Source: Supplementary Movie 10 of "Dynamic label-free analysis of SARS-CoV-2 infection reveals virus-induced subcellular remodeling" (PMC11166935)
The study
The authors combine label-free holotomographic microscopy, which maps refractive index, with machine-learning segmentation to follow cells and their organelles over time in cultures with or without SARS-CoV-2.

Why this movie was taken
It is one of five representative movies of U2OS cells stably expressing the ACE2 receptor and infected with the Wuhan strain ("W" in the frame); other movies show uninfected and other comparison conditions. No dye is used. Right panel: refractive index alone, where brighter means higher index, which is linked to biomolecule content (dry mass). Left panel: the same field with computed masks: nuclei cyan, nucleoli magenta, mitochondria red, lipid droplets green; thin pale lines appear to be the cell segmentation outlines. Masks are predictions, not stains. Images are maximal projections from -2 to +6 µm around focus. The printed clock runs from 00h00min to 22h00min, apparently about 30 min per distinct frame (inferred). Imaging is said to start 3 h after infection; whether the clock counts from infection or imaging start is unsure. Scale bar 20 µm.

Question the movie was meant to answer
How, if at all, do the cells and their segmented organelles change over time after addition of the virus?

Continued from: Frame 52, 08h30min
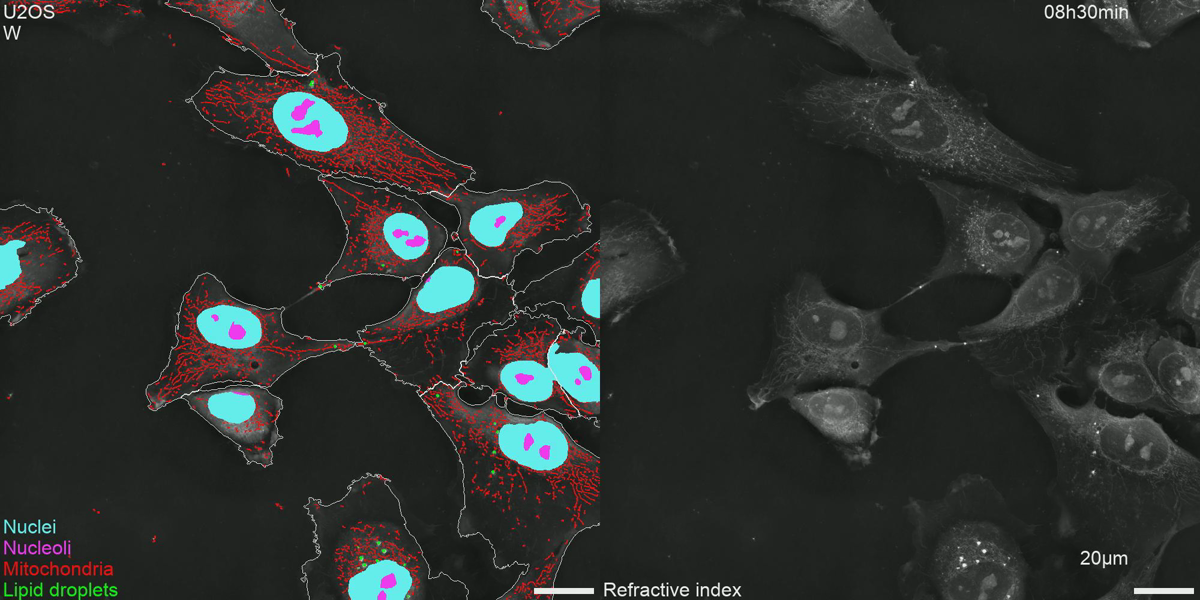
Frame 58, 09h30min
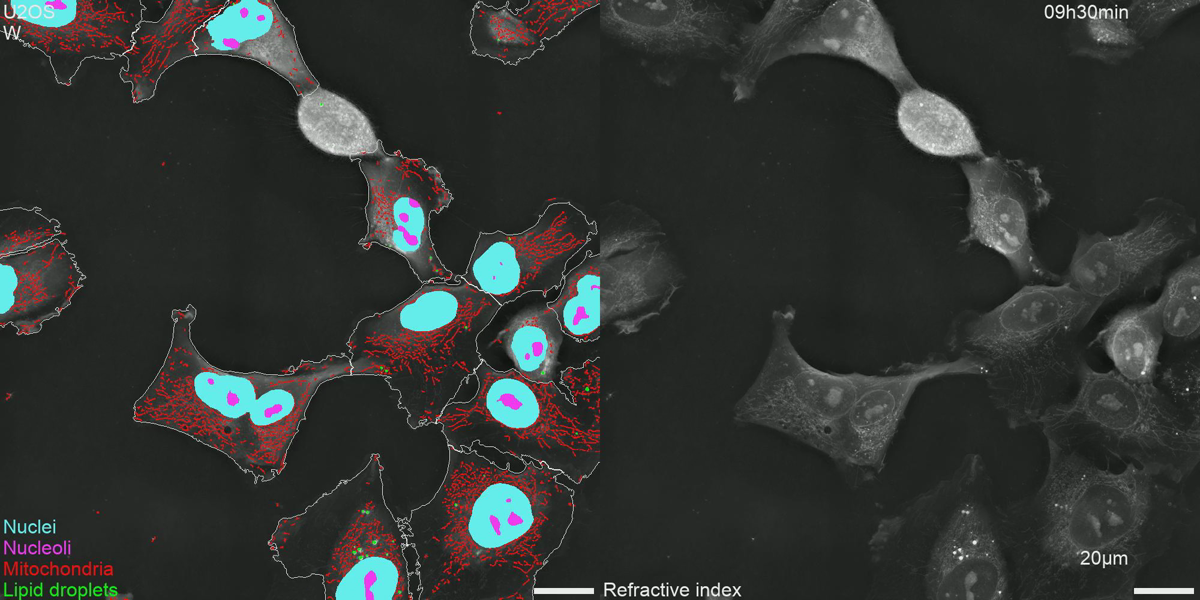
The cell with two nucleoli and the small compact cell below it now share one smooth outline, which could be fusion or close flat overlap. Their nuclei first drew close while a boundary and a denser small-cell body remained; within the next half hour both nuclei lay side by side. The small cell's dense, ruffled body has flattened, and mitochondria surround both nuclei, though cytoplasm around the smaller nucleus still looks slightly brighter. Spike binding ACE2 could fuse them, but spike is not imaged, the outline is a computed prediction, and overlapping cells have shared outlines here before. Whether the nuclei stay together will be the test.

The large upper cell has abruptly rounded into a dense ovoid, still anchored at both ends, with no resolvable nucleus. Mitotic rounding is likeliest, though injury or death is possible.

At right, the formerly apposed nuclei have separated: one cell is now compact and dense beside its flat neighbour, so that contact did not become fusion. Droplets remain sparse.

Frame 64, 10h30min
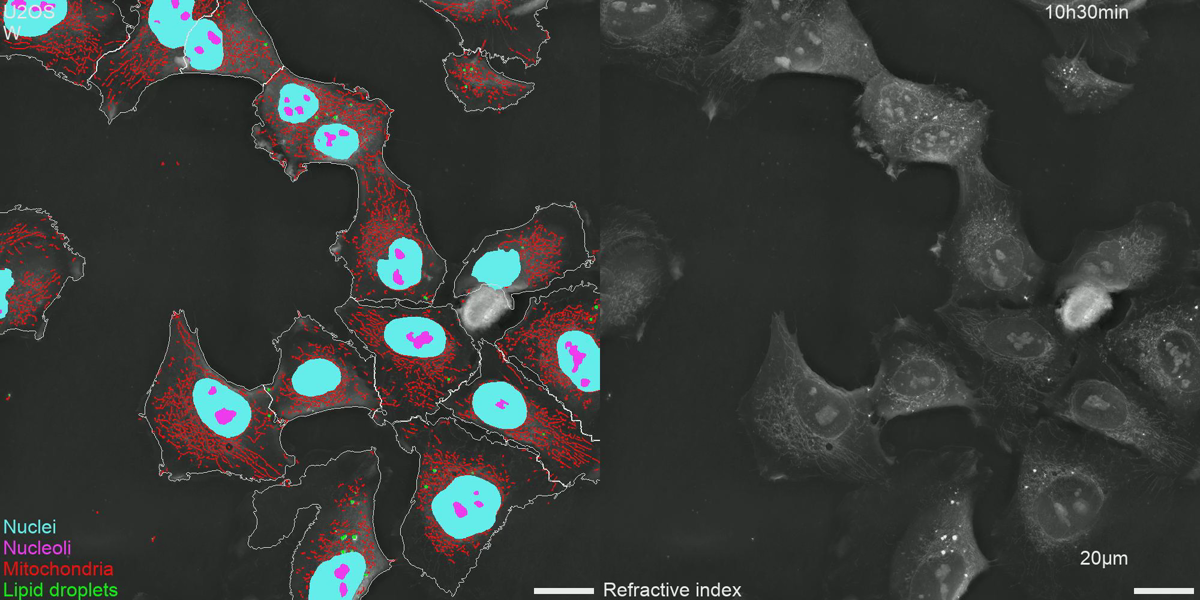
The large upper cell has completed mitosis: its ovoid first pinched into two lobes at a narrow waist, as expected of cytokinesis, then flattened within half an hour, showing two small nuclei, each with several nucleoli. Nuclear envelopes, nucleoli and a mitochondrial network have therefore re-formed, so this cell was still able to cycle, whatever its infection status. One outline surrounds both nuclei, but these are probably daughters still in close contact; failed cytokinesis is possible, whereas fusion is not needed to explain them.

The pair that shared an outline below had only overlapped. A boundary and a gap opened between the two nuclei, and the smaller cell crawled away, carrying its nucleus about 18 µm and leaving only a narrow contact. A merged outline in a single frame is therefore weak evidence of fusion.

The compact cell at right became rounder and denser with its nucleus and nucleoli plain, then shrank into a very dense body in which only a dim oval shows. That oval is probably the nucleus seen through thickened cytoplasm, so strong contraction fits as well as mitotic rounding or death. Droplets remain sparse, with no clear infection effect.

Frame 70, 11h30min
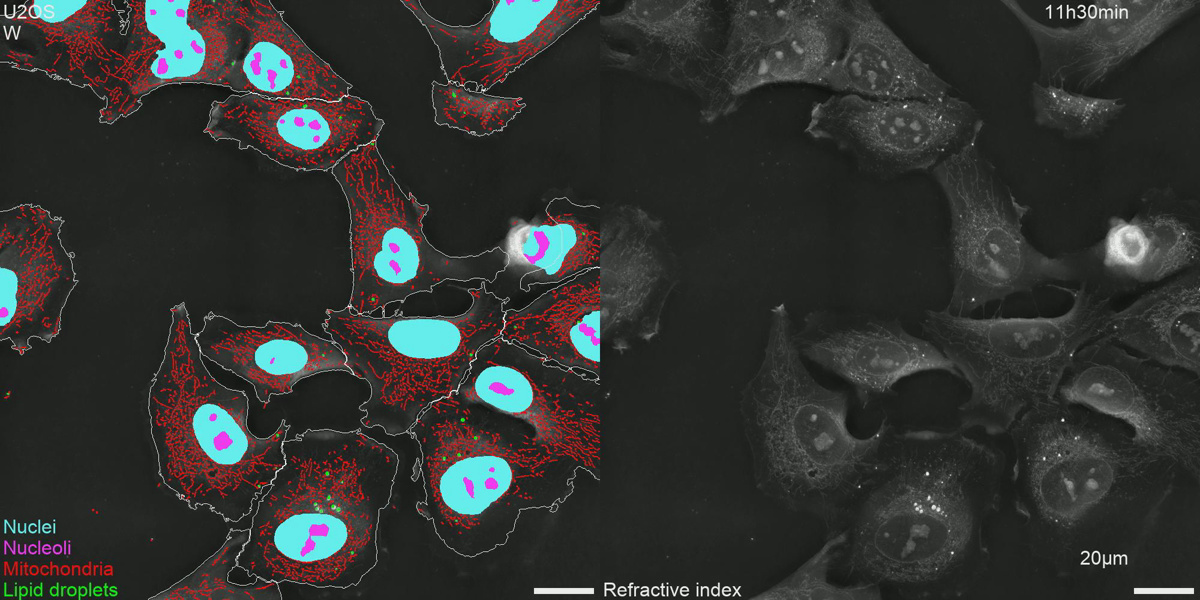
The two sister cells have separated. They shared one smooth outline half an hour ago, but a dark cleft now runs between their nuclei, which have moved from about 18 to 24 µm apart. Failed cytokinesis is therefore unlikely. Each daughter keeps a nucleus with several nucleoli and a mitochondrial network. A second gap partly separates the upper daughter from the neighbouring cell at top.

The very dense cell at right has neither divided nor re-spread. It stretched, then rounded into a bright-rimmed body with a dimmer oval centre, shifting about 25 µm until it overlapped its flat neighbour. The centre is probably its nucleus, less dense than the packed cytoplasm around it, and the body has not broken up. Strong contraction therefore fits at least as well as death or mitosis; the nuclear masks over it are unreliable.

Other cells keep trading contacts. The two lower-left neighbours let go, leaving thick concave edges probably held by contractile actin bundles, while the droplet-bearing cell spread broadly with its droplets still clustered by the nucleus. At lower right, two nuclei now share one outline, but a dense cell edge and cleft remain between them, favouring overlap over fusion.

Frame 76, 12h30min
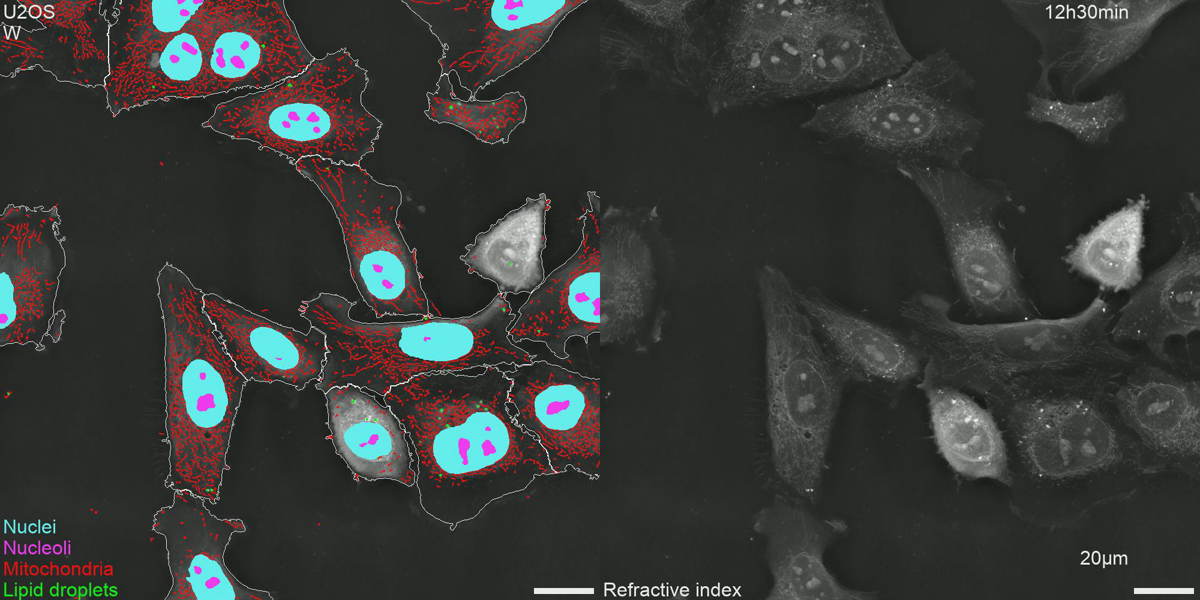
The first plausible fusions have appeared. At 12h00 the ring-like body at right had given way to a dense cell holding two nuclei, each with nucleoli, and the cytoplasm was similarly dense around both, whereas the flat neighbour had been thin half an hour before. The rounded cell had therefore probably survived, re-spread and fused with that neighbour; overlap remains possible. By 12h30 this body has contracted, with a ruffled margin, and only one nucleus is clear.

At top, the gap beside the upper daughter closed by 12h00, and its nucleus now lies close to a neighbour's in smooth cytoplasm with no dividing edge, about 30 µm from its sister. This arrangement has lasted two frames, longer than the earlier overlap below, so fusion is somewhat likelier than overlap.

Density and spreading still change freely. The droplet-bearing cell at the bottom released its broad lamella, contracted into a dense lens and carried its nucleus about 37 µm in the hour to the central group, leaving short marginal spikes that are probably retraction fibres. Its intact nucleus and nucleolus favour contraction over mitosis or death. At lower right, the cells that shared an outline have separated, each with its own nucleus, confirming overlap.

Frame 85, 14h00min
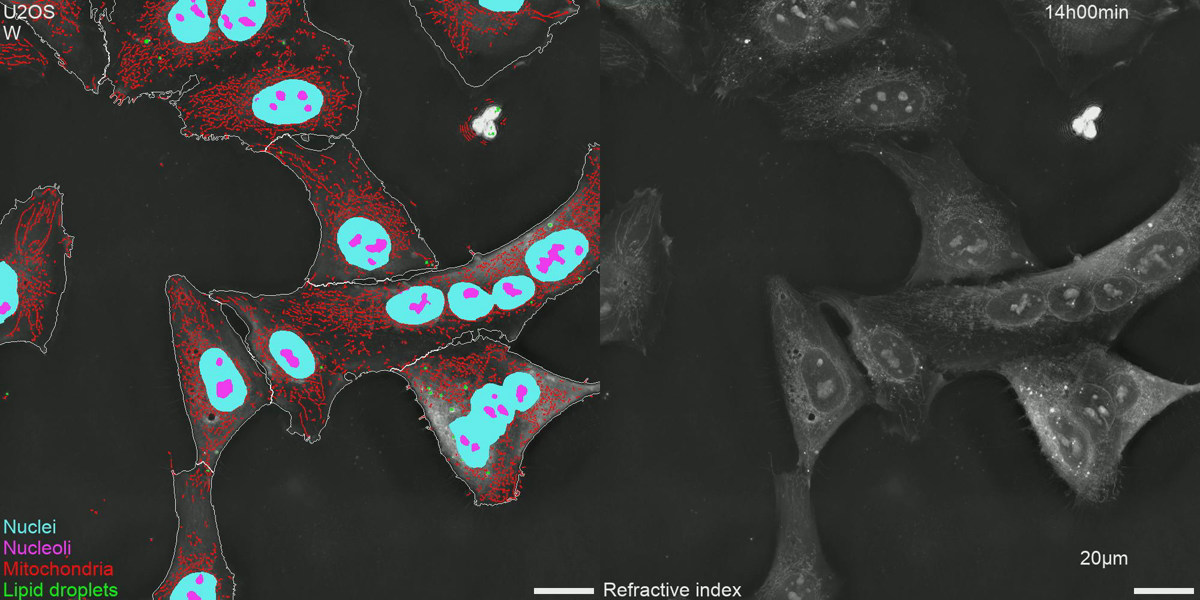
The central cells have now probably fused: this is the strongest sign of syncytium formation so far. The elongated cell and cells from the right became one smooth, mitochondria-filled band within half an hour. Its four nuclei kept their row through the next half hour. Unlike earlier overlaps, no internal edge shows and the nuclei stay together. The computed boundary with the small left neighbour has also vanished, but only in this frame, so I do not count its nucleus. Spike on infected cells binding ACE2 would explain the fusion, though spike is not imaged.

Below, two cells lost their boundary first and the dense droplet-bearing cell joined last. Three nuclei now crowd one contracted body; its denser, droplet-rich flank suggests incomplete mixing or remaining overlap. Nucleoli and thread-like mitochondria persist, so merger precedes obvious organelle collapse.

At top, the paired nuclei stayed together and moved jointly about 12 µm, strengthening the case for fusion. The gap to the lower sister cell has closed too, but its nucleus still lies apart. At upper right, a seemingly anucleate cytoplasmic piece was replaced by a very dense body, probably through its collapse.

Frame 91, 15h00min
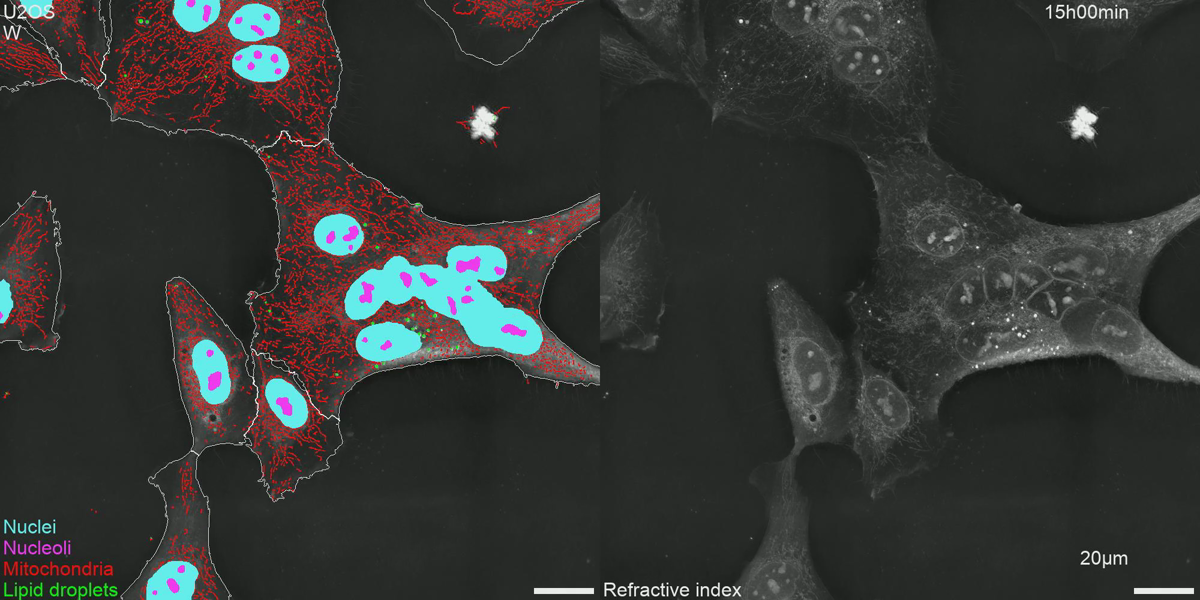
The central cells have probably formed a larger syncytium, merging in steps. The lower three-nucleus body first lost most of its boundary with the four-nucleus band; then the cell above, still separated by an open gap, joined within the next half hour. Eight nuclei now share one smooth outline with no visible internal cell edge. Seven cluster together, their rims still distinct by refractive index despite merged masks, so cytoplasms have fused, not nuclei. In other work, U2OS cells mixed so that spike meets ACE2 fuse into small syncytia that then amalgamate, with nuclei clumped at the centre (PMC8104966); microtubule motors are my guess for what gathers them here. Droplets now lie among the nuclei and mitochondrial threads fill the shared cytoplasm, suggesting mixing, although a dense lower margin remains. Its concave edges suggest contractile tension.

The small left neighbour has its boundary again, and its nucleus has moved about 16 µm away, so it remains separate.

At top, a third nucleus, that of the lower sister cell, has moved about 16 µm to abut the pair within one outline, making a second syncytium plausible. No organelle collapse is evident.

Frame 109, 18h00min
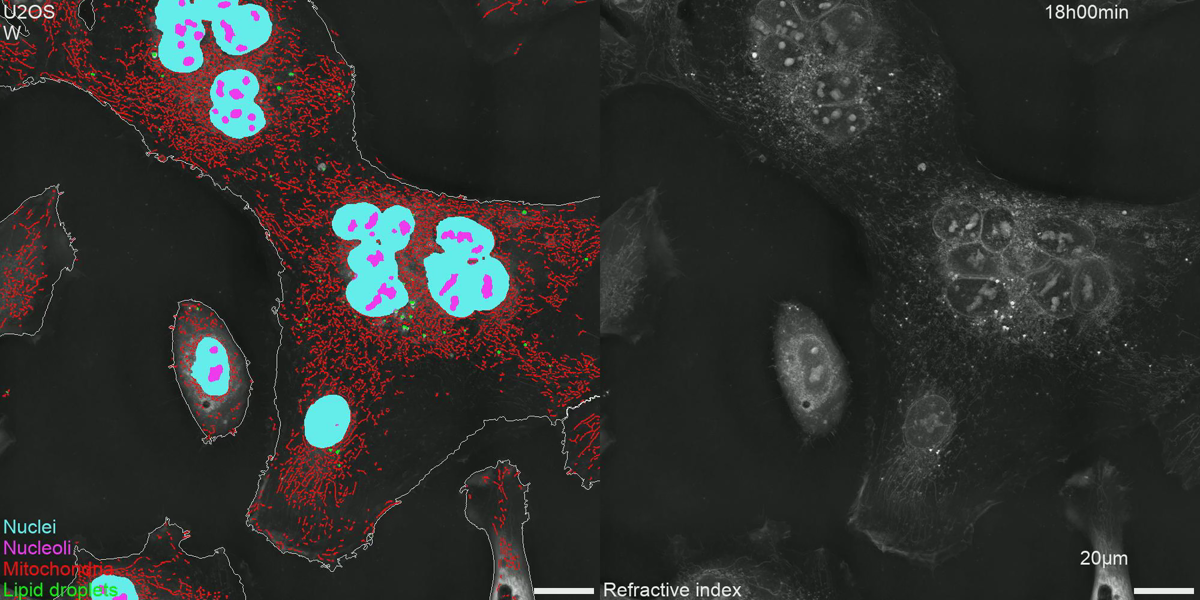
The syncytium is growing by recruiting neighbours, and its nuclei are gathering. The computed boundaries with the small lower-left cell and the upper multinucleate body were present at 16h00, gone by 16h30, and did not return. The small cell still stood out as a denser body until 17h30, then flattened into continuous cytoplasm by 18h00, so its mixing is best dated to that last half hour. About a dozen nuclei now share one outline.

The central nuclei have rearranged from a chain into a rosette around a granular, droplet-bearing core, while the upper pair moved about 20 µm toward it. Pooled centrosomes and dynein could explain this. Rims remain distinct; one narrow nucleus is no longer resolved, probably through overlap. The newest nucleus still lies apart.

Mapped droplets rose from about 35 to 50 by 16h30 and number about 40 now, mostly near nuclei, so lipid storage may be starting to rise. Mitochondria look short and crowded near the nuclei but still form threads around the newest nucleus; mean segmented length has not fallen, so fragmentation is not shown.

The vacuole-bearing cell has so far stayed separate, detaching and contracting with its nucleus intact.

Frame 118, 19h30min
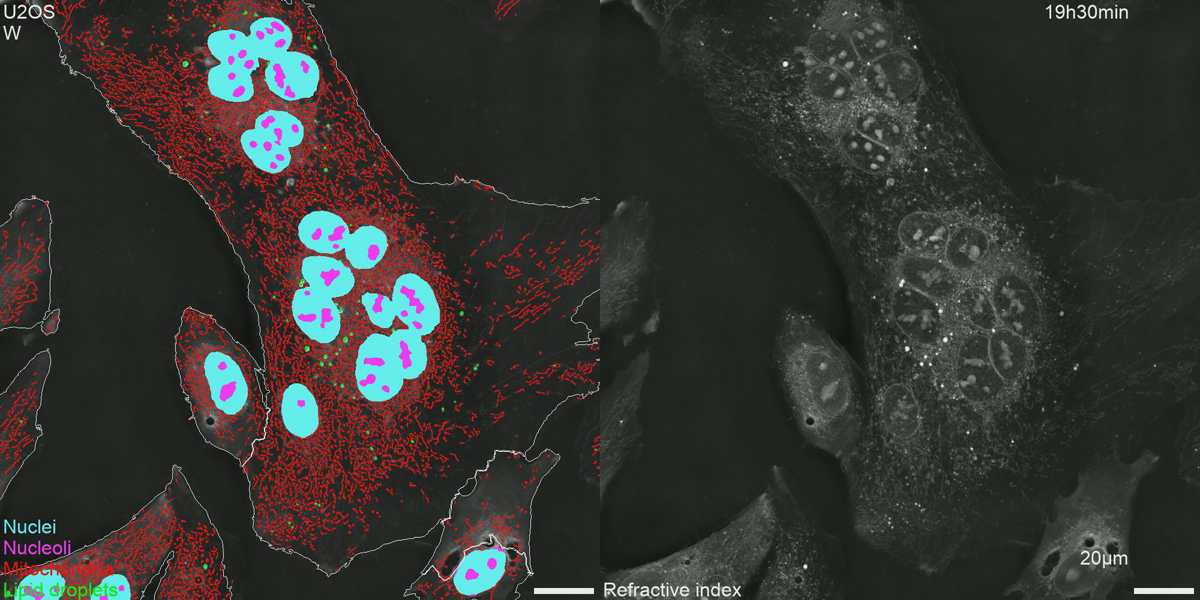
The syncytium is drawing its nuclei together while its body reorganises. The upper clusters have moved about 15-20 µm toward the centre, and the most recently added nucleus has narrowed its gap from roughly 45 to 30 µm. The central rosette is instead loosening into an open ring, its right-hand nuclei swinging about 25 µm toward the lower lobe. Pulling by motors from several microtubule centres could do both, though shifting cytoplasm may carry the nuclei. The narrow nucleus I could not resolve is distinct again, confirming overlap. About fifteen nuclei are now visible, but nuclei entering the field suffice to explain the increase.

Mitochondria have filled the lower lobe and thinned in the right arm, so the sparse periphery noted earlier was probably redistribution, not loss. They look short and dense around the nuclei, but threads run through the thin right arm. Droplets have spread through the ring and increased, from about 40 to 60 mapped across the field, mostly near nuclei. Nucleoli persist.

The vacuole-bearing cell has re-spread against the syncytium yet keeps its boundary. The lower-right cell carries larger vacuole-like spots beside its nucleus; stress or infection could cause these, but neither is shown.

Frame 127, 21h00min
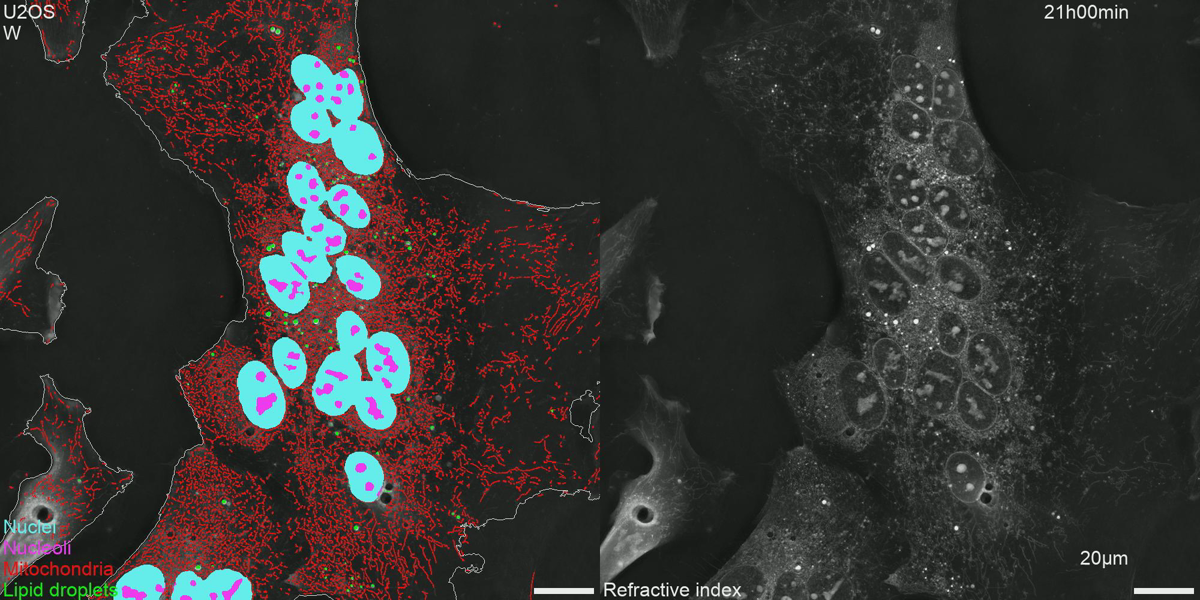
The syncytium is still recruiting neighbours, and its nuclei are being drawn into one column. The lower-right cell's boundary vanished first; its nucleus, with its vacuoles alongside, travelled about 50 µm inward at a fairly steady pace while the dense cytoplasm around it thinned, more consistent with transport through shared cytoplasm than with overlap. The vacuole-bearing cell on the left lost its boundary only in the last half hour, and its nucleus shifted about 10 µm to lie beside the others. Its cytoplasm remains denser, so mixing is incomplete or it still overlaps. At the bottom, a body with several nuclei cut off by the field edge has also lost its outline against the syncytium, but a density step remains, so its fusion is unconfirmed.

About 17 nuclei now have distinct rims and nucleoli. The upper groups have closed on the central nuclei as the ring stretched out, probably through microtubule motors aided by contraction. Mitochondria crowd around this column, with short threads scattered through the thin lobes. Mapped droplets have risen from about 60 to 77; they stay small and lie mostly near nuclei, so it is their number, more than their size, that is growing.

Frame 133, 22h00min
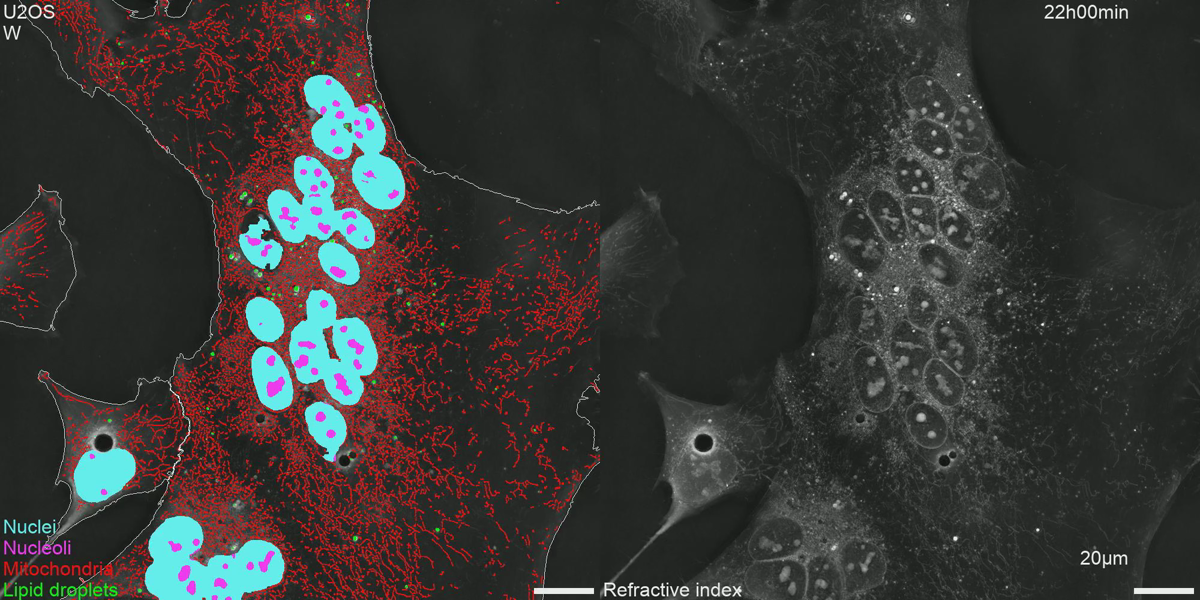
The syncytium is compacting its nuclei while it spreads at the edges. The same 17 nuclei remain, but their column has shortened from about 135 to 110 µm as upper nuclei moved down and lower ones up. The nucleus that arrived with its vacuoles has closed to about 16 µm from the lower cluster. Microtubule motors with cortical contraction could draw nuclei in as thin lobes extend. The left recruit's denser cytoplasm has evened out, supporting fusion.

The bottom body has moved further into view: four or five nuclei crowd around a dense, radiating centre, resembling a second syncytium. Its outline is continuous with the large one, but a density step leaves their merger unconfirmed.

The left cell, with its large vacuole, touches the syncytium yet keeps its boundary, and long mitochondrial threads fill its thin margin. Threads also run through the syncytium's thin lobes, so the short pieces around its nuclei may reflect crowding more than fragmentation. Nucleoli persist. Droplets stay small but number about 75, roughly twice as many per nuclear area as before the cells fused. By 22 h the clearest change is cell fusion, with droplets increasing alongside it; spike-ACE2 binding would explain the fusion but is not proven here.

